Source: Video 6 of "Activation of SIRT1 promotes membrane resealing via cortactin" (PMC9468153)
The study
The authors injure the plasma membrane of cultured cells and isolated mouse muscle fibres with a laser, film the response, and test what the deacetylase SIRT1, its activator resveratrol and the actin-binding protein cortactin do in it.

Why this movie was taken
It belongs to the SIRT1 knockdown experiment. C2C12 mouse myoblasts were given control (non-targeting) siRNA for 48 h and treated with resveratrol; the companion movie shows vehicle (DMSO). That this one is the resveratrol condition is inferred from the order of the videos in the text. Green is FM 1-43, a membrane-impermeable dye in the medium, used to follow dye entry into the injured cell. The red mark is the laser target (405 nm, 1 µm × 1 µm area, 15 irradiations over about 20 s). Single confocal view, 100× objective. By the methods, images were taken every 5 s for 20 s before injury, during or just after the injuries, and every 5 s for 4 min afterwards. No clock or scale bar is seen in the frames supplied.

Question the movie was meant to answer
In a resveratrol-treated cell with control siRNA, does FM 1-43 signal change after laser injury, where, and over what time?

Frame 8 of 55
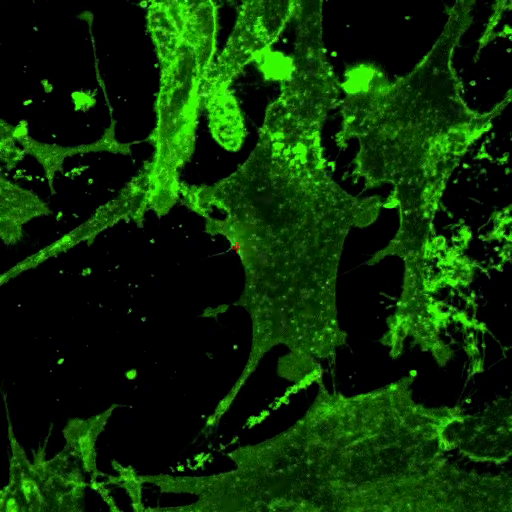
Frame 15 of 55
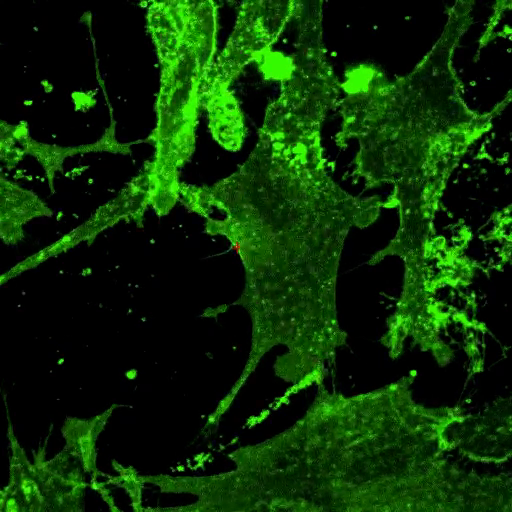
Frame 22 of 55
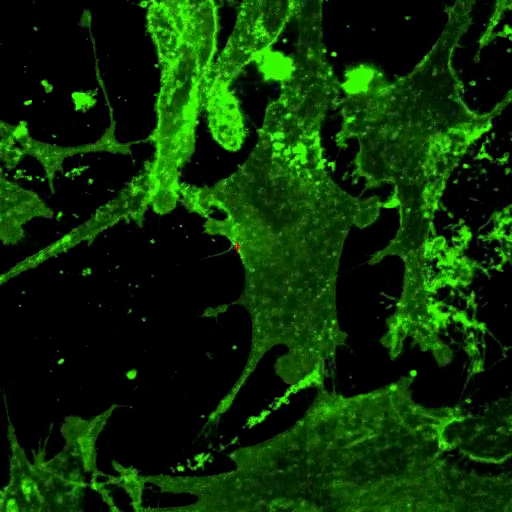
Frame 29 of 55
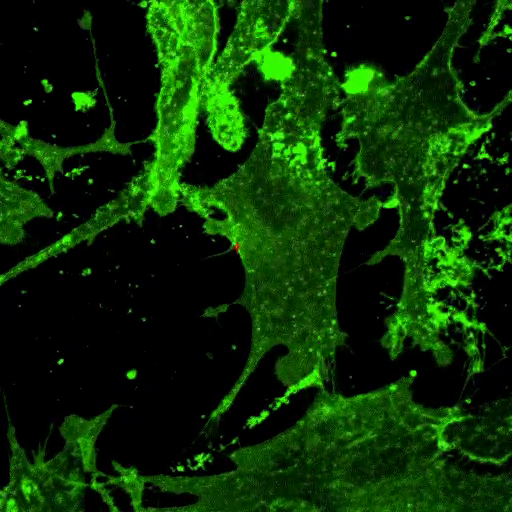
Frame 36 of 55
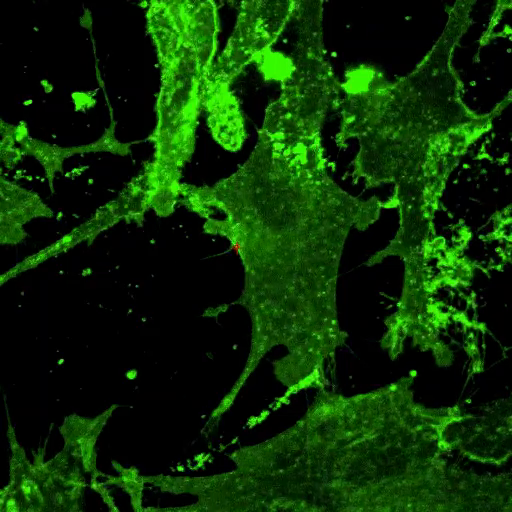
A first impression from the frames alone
The rim stops gaining dye early while the rest of the cell keeps filling for minutes. FM 1-43 at the injured rim levels off by about frames 12-13. The label still moves into the mid-body and far cytoplasm until about frame 43, and the rim shows no matching loss. Trapped dye that was only redistributing should lower the rim, so the simplest reading is continued entry through a shrinking leak, slowed by binding to internal membranes. Saturation near the wound, or supply from planes above or below, are alternatives. It matters because a readout at the wound alone would suggest resealing in about half a minute, whereas a whole-cell readout suggests minutes.

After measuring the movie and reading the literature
Wound edge stops brightening before the cell fills
After a laser wound the edge of one muscle precursor cell stops gaining dye within about 40 seconds while the rest fills for minutes, most simply because dye keeps entering and spreads slowly, so the plateau at the edge does not by itself time the repair.

Nothing in this movie shows the hole directly. No washout, depth stack or separate closure marker exists, so the cause below is inferred from dye alone, and mostly from one cell.

What is seen is clear. The wounded myoblast fills from the wound outward. FM 1-43 signal just inside the edge jumps at frame 6 and is near its maximum by frames 12-14; successive zones follow, the farthest levelling at frames 42-48. After removing a compression step, the rim at frame 13 has 94% of its later level while the whole cell has 34%. Drift, clipping and repeated frames do not explain this. The rim holds to frame 43 and falls afterwards for unclear reasons.

The early plateau is not universal. Four of six cells measured have a near-flat rim during frames 20-43 (Videos 1, 5, 6, 7). Videos 2 and 8 do not; Video 2 is another resveratrol cell. In all six the rim leads the mid-cell zone.

For Video 6, dye that was already bright and merely redistributed behind a closed hole should drain from the rim and leave the total flat. Diffusion fitted in the cell outline rejects this for closure at frames 10 to 31. Continued entry is the best reading, at about 60%. The first reader's step to a shrinking leak is weaker: a constant leak also nearly flattens the rim, because cytoplasm beside a source soon loses dye outward almost as fast as it gains it. A decaying leak with a time constant near two minutes fits better (5.9 against 12.0), but this advantage nearly vanishes in Videos 7 and 8.

The strongest evidence against is a rival model in which the hole shuts at frame 8 and the trapped dye brightens slowly. It fits better than a constant leak (8.25). It misses the early and late totals and needs much slower membrane binding than described for this dye, yet it is not excluded.

Video 7 is a SIRT1-knockdown cell, a condition the paper reports as having persistent entry. Its rim is flat while its whole cell still rises, which argues against reading a flat rim as resealing; bath loading accounts for some of that rise.

The paper measures whole cells, and its mean curve here creeps up to 280 s, so the slow part is plotted and the rim comparison is not. That whole-cell accumulation marks an open lesion is already printed (PMC4942495). What remains is an ordinary diffusion effect and a modest caution against wound-only readouts.

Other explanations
1. Closure within about 10 s of first entry, then slow brightening of internalised dye as it meets internal membranes. Mean squared error 8.25 for sealing at f8, 17.8 at f14, 42.8 at f21. For: beats constant leak. Against: total predicted 14.5 at f48 (16.7 observed), total at f13 8.1 (4.7 observed), and brightening at 0.107 per frame (about 45 s), whereas FM 1-43 is described as partitioning rapidly. Not excluded; about 25%.
2. Early closure with bright dye only redistributing: rejected in 2D. Under 5%.
3. Supply from other planes: effective D of about 55 px2 per frame, assuming 0.25 um pixels, would equalise 3 um of depth in a frame or two (inference, assumes equal spread in depth). Untested; about 5%.
4. Rim saturation: clipping excluded in Video 6. Binding-site saturation unlikely since rims in Videos 7 and 8 gain 113-129 units against 68, but in other cells, where about 2% of rim pixels clip. About 5%.
5. Bath loading of surface membranes: intact patches rise 12-35% in Videos 5, 7 and 8 but dim or stay flat in Video 6. Cannot explain Video 6; does inflate late whole-cell rise in the others.

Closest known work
Nearest: PMC4942495 (opened). Same laser and FM1-43 assay; says entering dye partitions into internal membranes, integrated cellular fluorescence records how long the lesion is open, and the end of accumulation marks repair; in five of seven cancer lines entry lasted all 360 s. Left as new: only the rim-versus-interior timing and the demonstration that the rim can flatten while the total rises.
PMC7432481 (opened): myoblast laser injury; plateau of interior FM1-43 read as repair, unabated rise as failure. No ring-by-ring kinetics in passages read.
PMC5964096 (opened): Dictyostelium; propidium iodide begins at the wound and spreads over the cytoplasm; non-ceasing influx for large wounds. Different cell and dye.
PMC6594621 (opened): same group's earlier SIRT1 paper, same assay, per-cell intensity; no rim comparison in passages read.

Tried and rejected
Flat rim as proof of a shrinking leak: rejected, a constant leak nearly flattens it. Free-seal fit drifted past the movie end, so closing times were forced. An earlier dark-dye fit (9.3) used a different source model and was replaced by a check. A check returned nothing and was rerun as checks. Comparing leak lifetimes between treatments: dropped, one cell per condition, bath loading, poor fits. A universal early rim plateau: dropped, Videos 2 and 8 lack it. Drift, frozen frames, clipping: rejected as causes in Video 6. A small early dip far from the wound at f6-12 (larger in Video 2), also in the paper's mean curves, was not pursued; none of the models reproduces it.

